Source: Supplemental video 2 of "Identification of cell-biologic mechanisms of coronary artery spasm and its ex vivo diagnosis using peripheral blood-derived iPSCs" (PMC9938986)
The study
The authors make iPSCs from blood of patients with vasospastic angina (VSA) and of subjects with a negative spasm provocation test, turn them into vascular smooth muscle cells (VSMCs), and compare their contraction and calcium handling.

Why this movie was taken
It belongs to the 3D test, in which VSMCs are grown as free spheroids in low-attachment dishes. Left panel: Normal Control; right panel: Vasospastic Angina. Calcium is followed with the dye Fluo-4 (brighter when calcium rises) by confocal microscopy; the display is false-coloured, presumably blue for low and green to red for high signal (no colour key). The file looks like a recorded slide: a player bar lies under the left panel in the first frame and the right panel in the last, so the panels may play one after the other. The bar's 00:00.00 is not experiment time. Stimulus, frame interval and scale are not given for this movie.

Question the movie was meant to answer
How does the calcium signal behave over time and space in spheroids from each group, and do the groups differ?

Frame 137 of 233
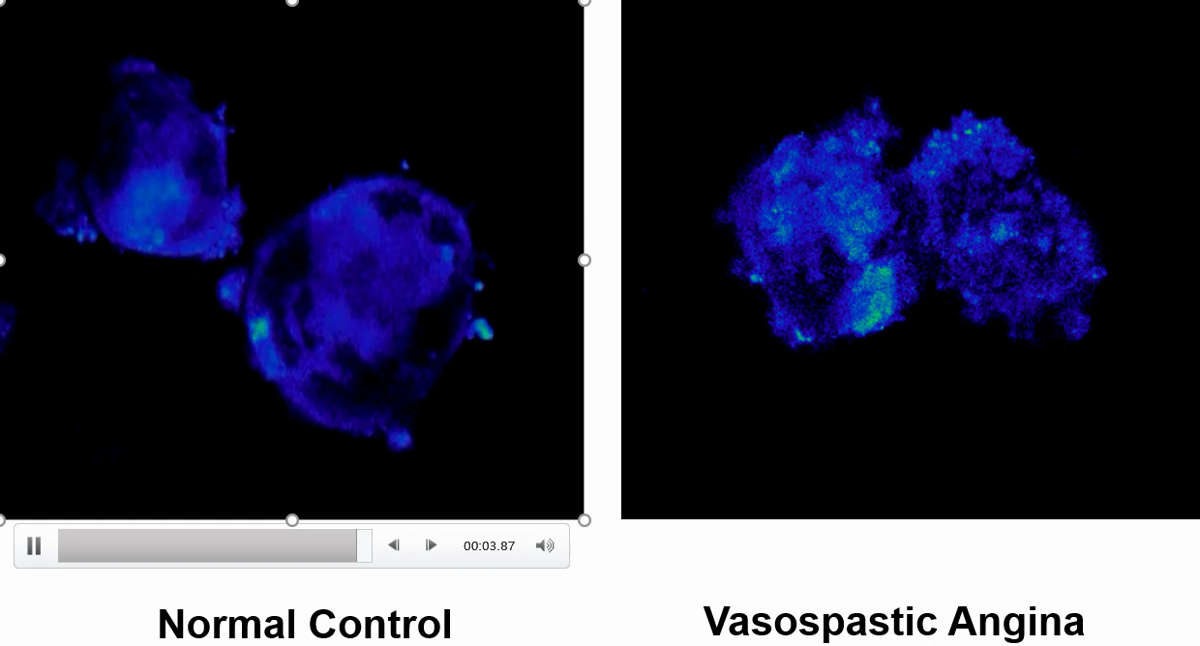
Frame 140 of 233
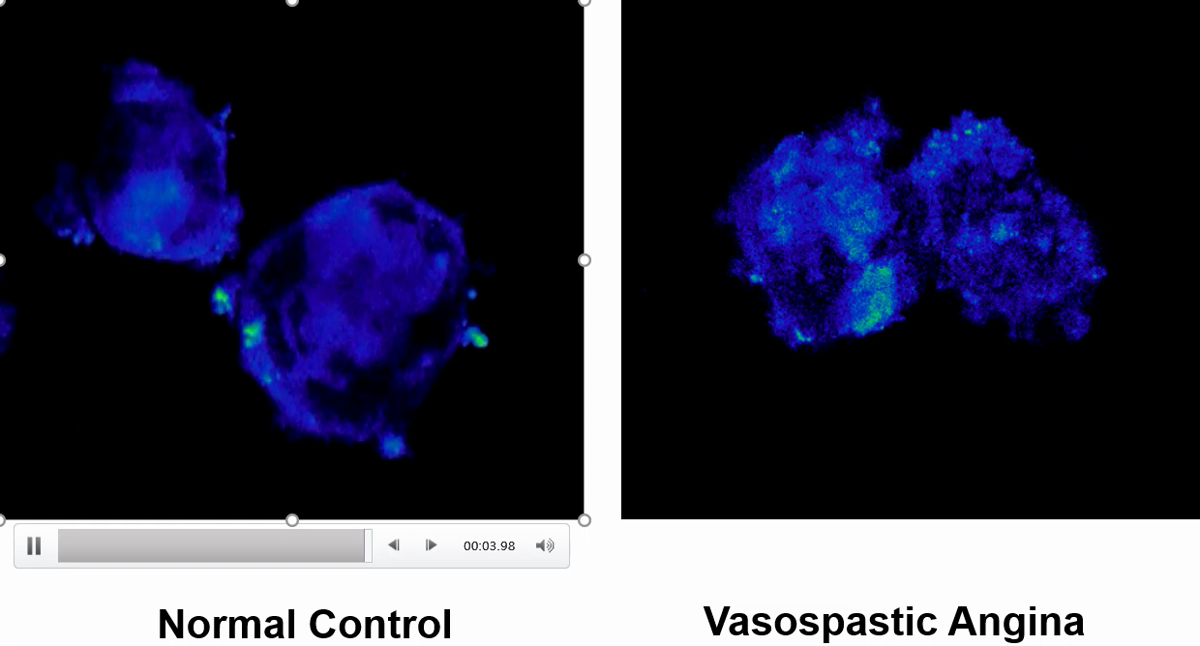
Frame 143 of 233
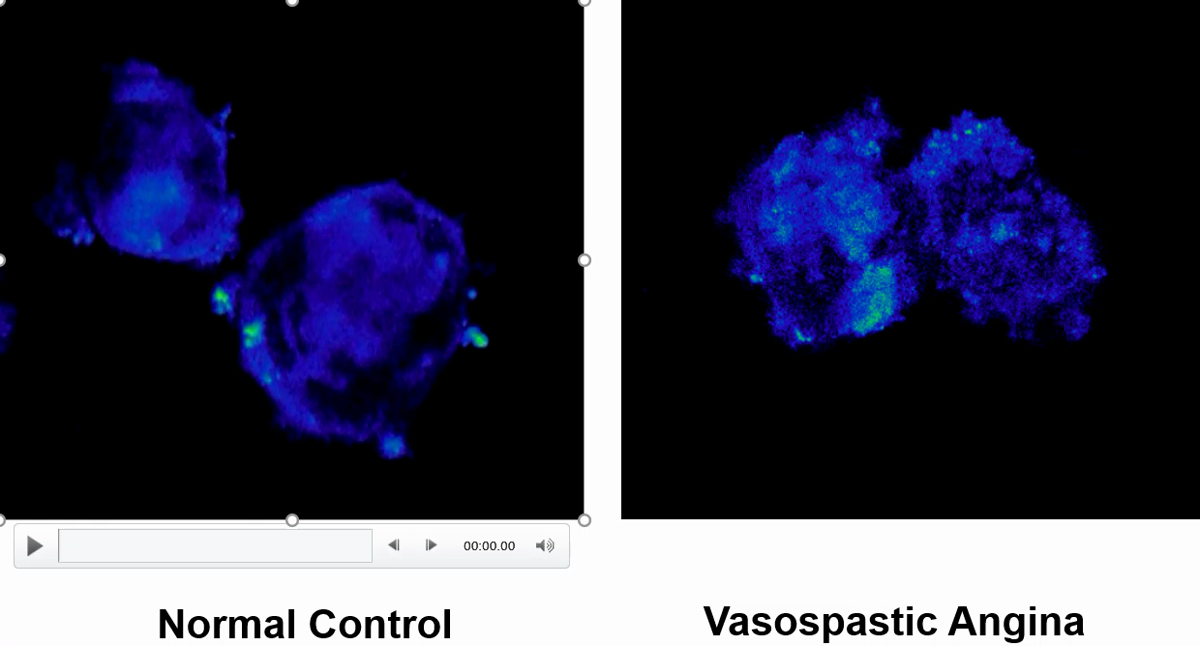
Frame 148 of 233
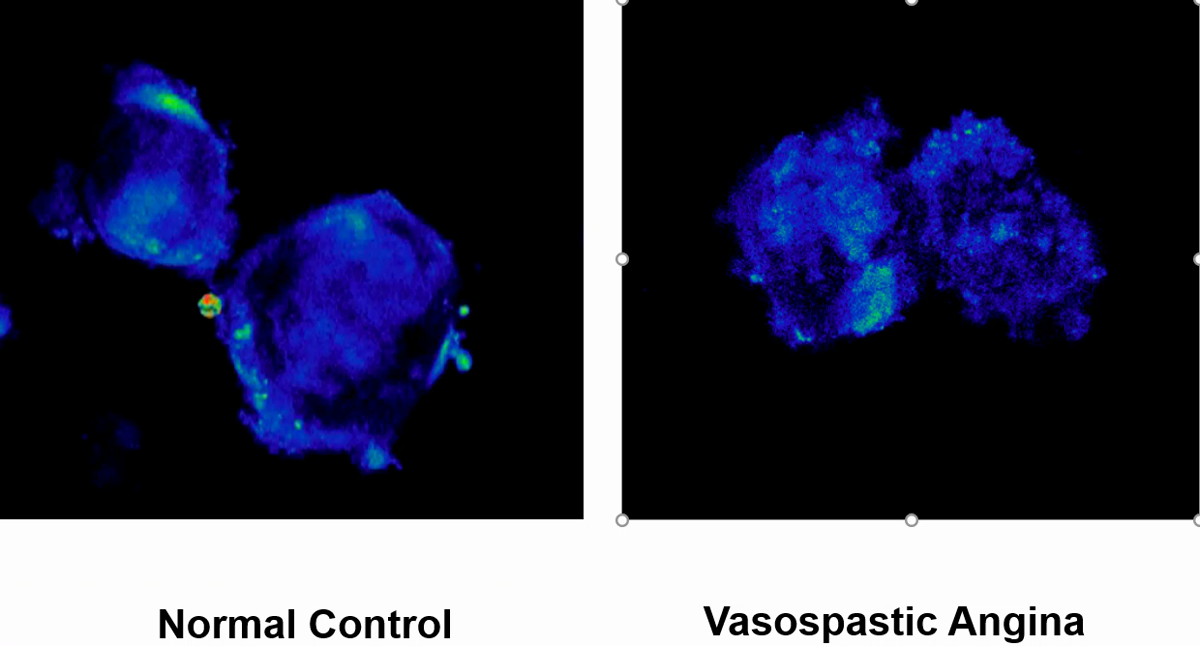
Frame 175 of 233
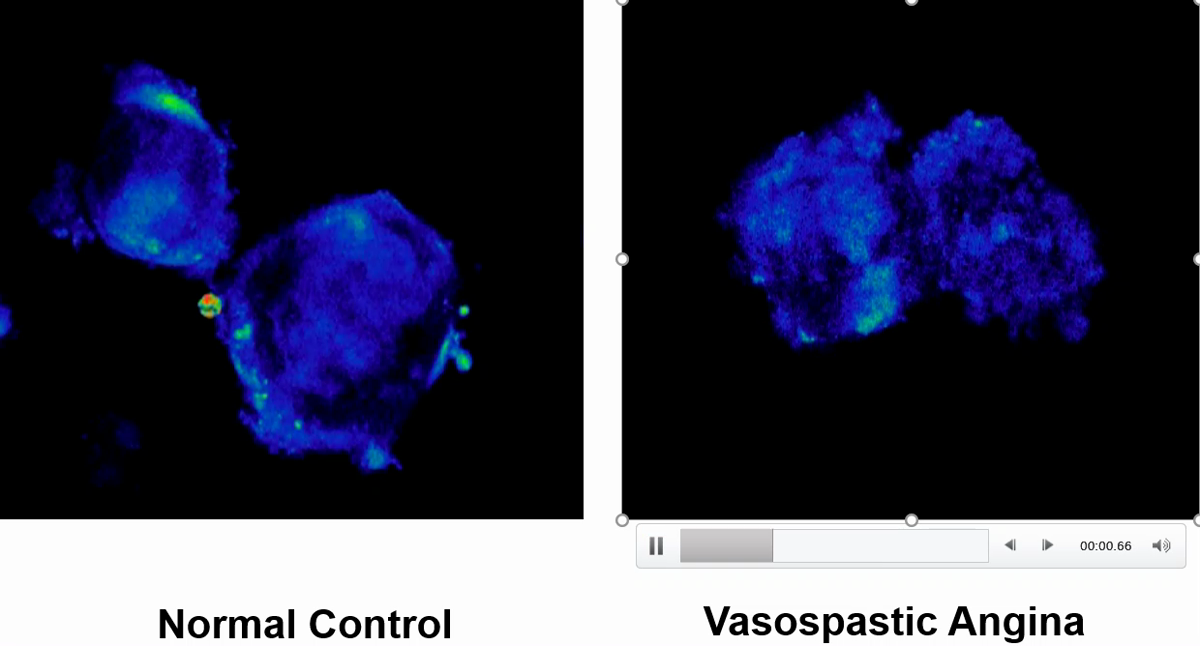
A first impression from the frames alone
Patient activity begins at separate sites in both spheroids as a bright loose body crosses the field. After a quiet start, an interior patch in one spheroid and the far rim of its neighbour light together while a bright body passes below (visible at 169). Gap-junction spread should reach nearby cells first, so near-simultaneous onset at distant sites suggests a shared cue in the medium. Inference: the cue could be an added agent, flow, or ATP from a damaged calcium-loaded cell acting on purinergic receptors. If so, the panel shows evoked sensitivity and not spontaneous firing, which changes how the groups should be compared.

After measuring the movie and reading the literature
Patient spheroids fire together, probably after carbachol addition
In one patient recording, separate patches in two touching clumps of muscle cells light up together as a bright loose body drifts into focus; the stimulant that the paper says was used is the likeliest trigger, but the movie does not show when it was added and cannot fully clear the loose body.

What cannot be tested comes first. These files hold no vehicle control, no mark of when an agent was added, no receptor or gap-junction block, and one patient spheroid field with one passing body. Cause is therefore inferred throughout.

The event is real. In that field the five baseline frames have 0-1 active tiles of 323; at frame 167, 45 switch on. Both spheroids take part, with four clear separate starts and one small one. In all 15 detector settings this frame has the most onsets, 3-6 against at most 2-3 in any other. The probabilities (7e-5 to 2e-3) are post hoc and assume independent sites. Control regions are flat and image shift is small. The body brightens and fades in mid-field, so it drifts through the focal plane.

A shared cue is reasonable, and the supplement names one: the legend for Supplemental Figure 5 says the spheroids received 250 uM carbachol. Methods for plated cells describe hand-loading at 20 s, and Figures 2 and 3 plot an early peak followed in patient cells by later peaks. The patient cell in video 1 is also quiet, then rises with its neighbours. But only the patient clips (2 of 2) show this form. The control clips do not (0 of 2): one is already bright at its start, the other shows scattered events amid shape or focus changes. I put carbachol at about 70%.

Results that count against my reading, including two corrections. A small site 82 px from the body flashes only in the burst, and it is nearer than the silent patch I first cited. Tissue over 260 px away is silent at onset. Both fit a released factor. Yet the active fraction does not fall with distance up to 220 px, and the largest response is 209 px away. Sites re-fire at 178-203 with no body in view. ATP from the body stays possible, at about 7%. Second, the first reader held that simultaneous distant starts argue against gap-junction spread. Arterial waves can run at 2.6-3 mm/s, far more than a spheroid per 2-s frame, so timing alone cannot exclude coupling; dark tissue between the sites is the better argument.

The paper already says the spheroid response was evoked, in its supplement legend. What I did not find there is the shared start and the loose body, though the Supplemental Figure 5 images could not be opened. As a note on reading the movie it is useful: this panel should not be read as spontaneous firing. As biology it is ordinary.

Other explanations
1. Pipetting or flow acting mechanically, alone or with carbachol: about 12%. For: the body moves at that moment. Against: image shift is tiny and activity outlasts the body. No vehicle control.
2. ATP or other factor from the loose body: about 7%. For: body first seen one captured frame before the burst; a small near site (82 px) flashes only then; tissue beyond 260 px stays silent. Against: active fraction does not fall with distance up to 220 px (0.16, 0.18, 0.17, 0.31 at threshold 25); the largest response is 209 px away; the bright patch at 125 px is flat (may be unresponsive); sites re-fire without a body. In 1 control field, bodies beside spheroids give no burst, but these are settled, not passing, so this is weak.
3. Fast gap-junction spread from one start: about 6%. PMC6169741 reports waves at about 2.6-3 mm/s; at about 2-s frames that covers millimetres, so near-simultaneous onset at distant sites does NOT exclude it, contrary to the first reader. Against: tissue between sites stays dark.
4. Spontaneous firing by coincidence: about 4%. Against: P 7e-5 to 2e-3, post hoc; quiet baseline alone is weak (P about 0.13).
5. Focus or display artefact: about 1%. Control regions flat, little drift.

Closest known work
PMC9938986 (source, opened): same spheroids and movie; states carbachol and multiple sparks. Not found in what I read: the shared site-by-site start and the loose body. That description is all that is left as new.
PMC13506759 (opened, passages): mouse bladder slices; carbachol and PGE2 recruit individual muscle cells, and the discussion says cholinergic drive is needed for broader synchronization. Same: cholinergic recruitment seen by confocal calcium imaging. Differs: tissue, graded doses, no loose bodies.
PMC6169741 (opened, passages): gap-junction calcium waves at about 2.6-3 mm/s in rat mesenteric artery; asynchronous spikes remain after block. Differs: KCl pulses, intact artery. It weakens the argument that simultaneity excludes coupling.
PMC5979498 (opening only, not opened): necrosis can release nucleotides; general background for the ATP rival.

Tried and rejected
My earlier claim that the silent patch was nearer to the body than any responding site: wrong, withdrawn. My earlier claim that gap-junction spread could not link the spheroids in one frame: wrong at about 2-s frames, withdrawn. Focus or stage jump: drift small. Body as necessary for firing: later starts occur without it. Body as sufficient: only 1 control field with settled bodies, weak. Same onset detector on the control spheroids after registering each one: it finds the visible patch at 26 and active pixels at 126 (not counted as a new onset), with at most 3 onsets in one frame (72), but that frame has a large shape or focus change, so the control count is unreliable. Fixed-threshold site traces missed the noisy left rim. Player time to seconds: only bracketed. First script failed on import; first control trace of video 1 failed for memory, redone in a check. Supplement figure not displayable.

